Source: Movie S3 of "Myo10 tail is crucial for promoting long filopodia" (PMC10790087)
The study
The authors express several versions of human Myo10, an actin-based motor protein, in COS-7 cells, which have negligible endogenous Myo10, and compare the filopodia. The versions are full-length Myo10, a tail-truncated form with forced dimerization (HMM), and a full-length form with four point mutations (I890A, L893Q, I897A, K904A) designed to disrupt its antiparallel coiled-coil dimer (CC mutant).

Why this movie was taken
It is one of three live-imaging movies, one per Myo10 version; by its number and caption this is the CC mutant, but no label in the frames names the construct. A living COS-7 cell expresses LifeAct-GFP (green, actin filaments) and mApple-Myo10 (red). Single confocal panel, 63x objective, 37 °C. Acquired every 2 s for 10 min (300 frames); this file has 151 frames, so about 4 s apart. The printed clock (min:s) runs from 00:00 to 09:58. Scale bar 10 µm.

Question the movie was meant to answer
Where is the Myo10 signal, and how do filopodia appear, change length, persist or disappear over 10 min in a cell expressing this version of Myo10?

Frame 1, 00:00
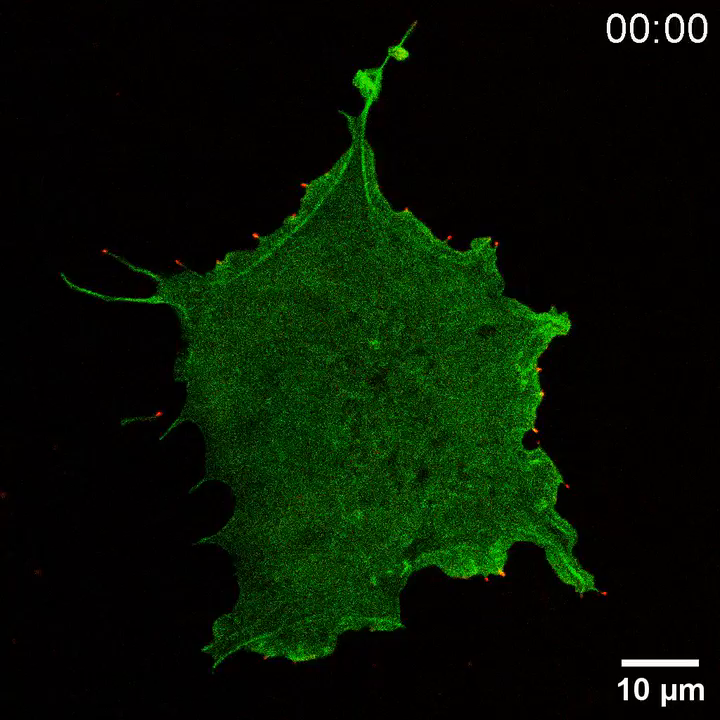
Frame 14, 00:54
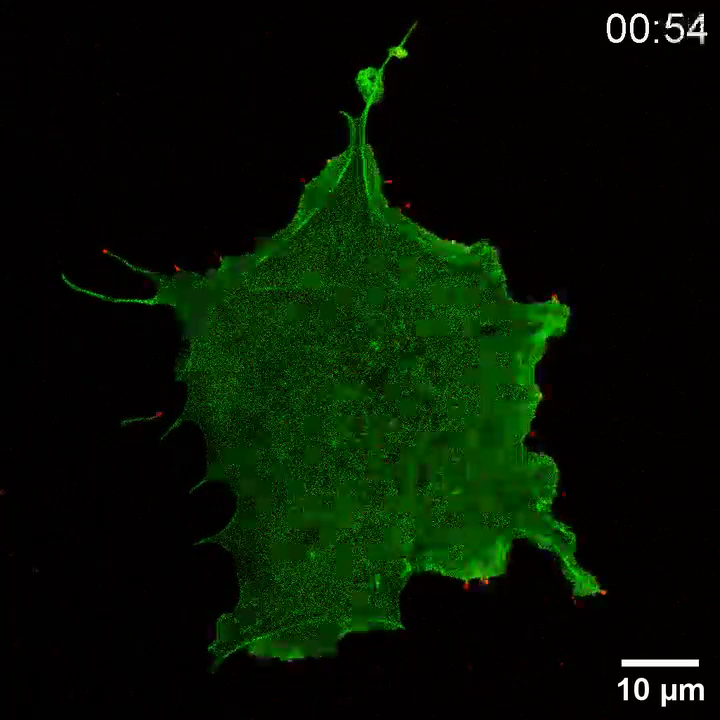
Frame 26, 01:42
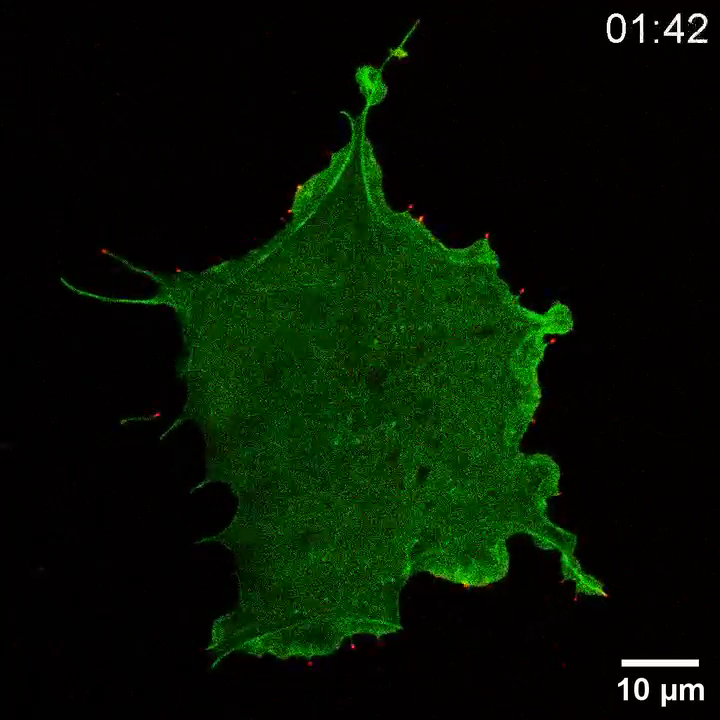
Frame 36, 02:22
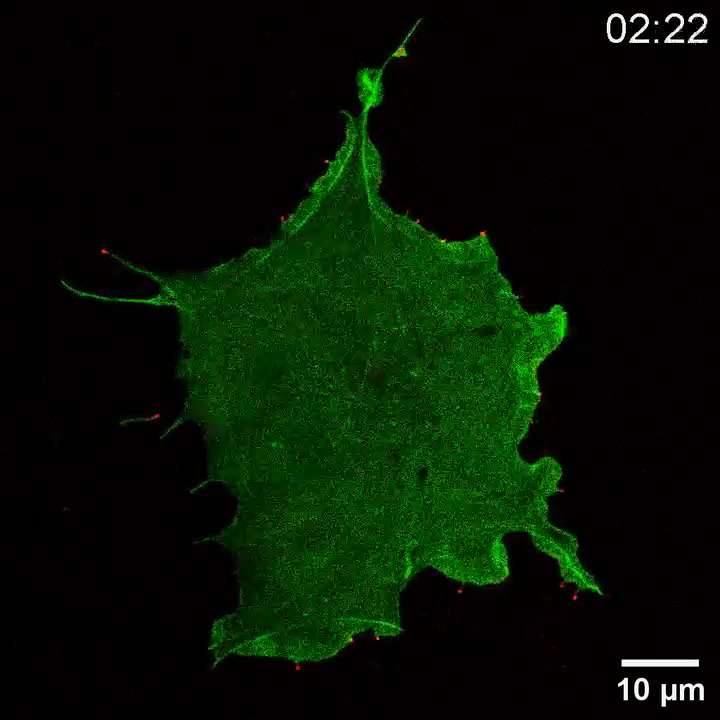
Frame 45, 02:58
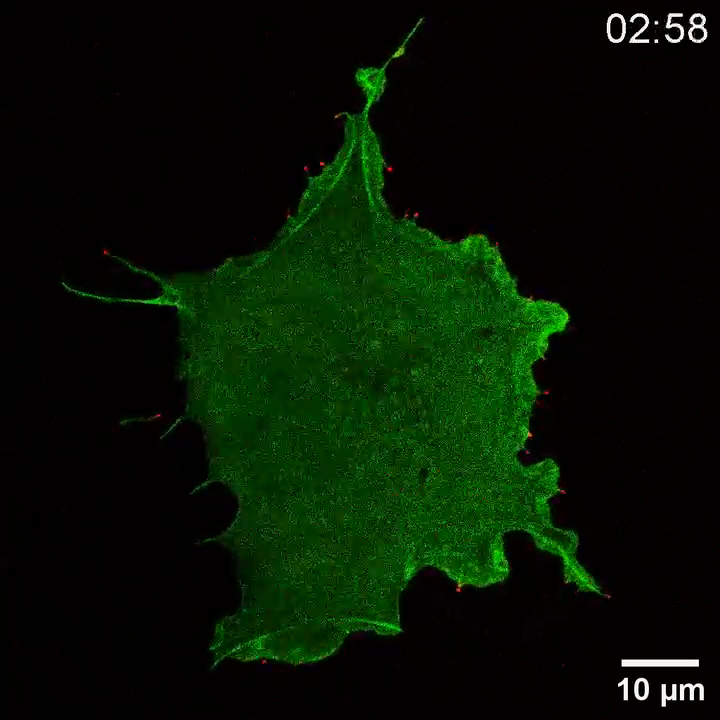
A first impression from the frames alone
Seemingly detached actin fibre keeps Myo10 at its cell-facing end for ten minutes, then shows some at the outer end. Frames: a LifeAct segment several micrometres long stays in place with a visible gap to the margin. Its Myo10 spot lies at the end nearer the cell throughout, and Myo10 also appears at the outer end late on. Knowledge: an active Myo10 collects at barbed ends, which normally face away from the cell. Inference: the filaments may be reversed or of mixed polarity, as in a fibre torn off and stabilized. Alternatively, the inner spot may be the tip of a second, very thin filopodium from the cell that meets an old retraction fibre. A cap held for ten minutes on a possibly disconnected fibre would also mean that retention needs no supply from the cell.

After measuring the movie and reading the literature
Isolated actin fibre carries Myo10 facing the cell
In one cell, one 5-µm actin fibre lying about 3 µm off the cell edge kept a patch of the motor Myo10 at its cell-facing end for ten minutes, but the movie cannot show whether the fibre is really cut off or which way its filaments point.

This rests on one fibre in one cell. The tests that would decide its meaning (membrane marker or z-stack, bleaching, polarity decoration, earlier footage) do not exist in the movie, so reversal and supply-free retention are untested.

Filopodia normally point their growing, barbed filament ends away from the cell, and Myo10 gathers there. The first reader saw a fibre beyond the left margin with Myo10 at the end facing the cell.

The main part is real. A fibre about 5 µm long stays off the mid-left margin. Its red spot is above 50 grey levels in 150 of 151 frames, at the inner end in every sampled frame, 2.5-3.5 µm from the cell edge. The best path across the gap has brightness 2.4-4.3, against 13.7-27.5 for an attached neighbour and 0.6-1.7 for empty background. No strand is visible; a very faint one is not excluded.

The fibre is not fixed. It shifts about 0.6 µm outward, while the whole frame shifts by 0-1 pixel. The spot goes with it, which favours it being part of the fibre. Against this, frame-by-frame correlation of spot and outer end is only 0.44, and other edge structures also moved.

Late Myo10 at the outer end is not established. The colour turns yellow in one coding step for 4 frames, green still exceeding red. Attached green fibres do not show that colour, so some red may be present, but a similar tint occurs at frames 24-33.

The gap does not prove detachment. Sixteen of 62 other off-cell Myo10 detections, from 7 sites, also lack a visible shaft, and actin-free tethers are documented in stressed filopodia. Nor is Myo10 position a reliable polarity marker in a mutant with reduced tip enrichment. My best reading is a stable filopodium or retraction-fibre remnant with a Myo10 cluster, still joined by a hidden segment (about 45%) or severed (about 35%). A separate capped filopodium meeting it is about 15%.

It did not repeat. The one isolated fibre in S1 has no red cap in 9 of 9 frames tested, and S2 is no clean test.

The source paper's four figures, the text passages read and the supplement text do not report it. Nearest opened papers show actin-free tethers and Myo10 at bends of attached filopodia. What is left as new is a single example: a modest curiosity.

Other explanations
1) Separate thin filopodium whose Myo10 tip meets an old retraction fibre: about 15%. FOR: shaftless caps persist for several sampled frames higher on the same margin, e.g. one site from frames 91 to 151; spot and outer-end motion correlate weakly. AGAINST: contact must hold for 10 min as the fibre shifts, and only 9% of CC-mutant filopodia last the whole window. 2) Reversed polarity in a torn or flipped bundle: about 10-15%, a subset of the severed reading. FOR: Myo10 normally gathers at barbed-end tips (established knowledge). AGAINST: no polarity data; this mutant has reduced tip enrichment. 3) Passive trapping of Myo10 by membrane or adhesion: possible, untested. 4) Artefact: <3% for the inner spot (strong red, 181-199 mean, in frames 1-2), but about 40% for the outer-end Myo10.

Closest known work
Nearest opened: PMC6689027 (passages): in Myo10-induced filopodia, actin-free membrane tethers form when the actin core separates from the tip, and Myo10 patches break up and move inward with actin flow; same: visible actin lost between structures; differs: bead pulling or formin inhibitor, no isolated fibre with a cell-facing cap. PMC5651867 (passages): second extensions with sharp bends from adhesion sites; same: Myo10 at bends; differs: attached filopodia. PMC11527427 (passages): Myo10 amounts at tips, actin-detached Myo10; differs: no isolated fibre. PMC2910478 (passages): retraction fibres and filopodia are interconvertible; no Myo10 in passages returned. Abstracts only: PMC8448080 and PMC11257967 (protrusions as sources of vesicles), PMC5077179 (diffusion plus motor transport), PMC9727120 (mixed polarity in lamellipodia). Left as new: one example of Myo10 held for 10 min at the cell-facing end of an apparently isolated fibre.

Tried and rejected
Faint-strand search by averaging, row profile and bottleneck path: none found, attached neighbour detected easily. Drift test: whole frame 0-1 px, so the fibre's shift is not stage drift; registration of the long-fibre and bottom-left windows failed (jumps of 40 px) and is not used. My earlier claim that the neighbouring fibre moves oppositely is withdrawn: tip tracking and registration disagree. Luma inner-end tracking (constant 169) and long-fibre tip tracking (stuck at the window edge) failed. Summed red as a supply test: varies 2100-3800 with coding quality, uninformative. S2 isolated pieces not used. Ten literature searches: no matching report.

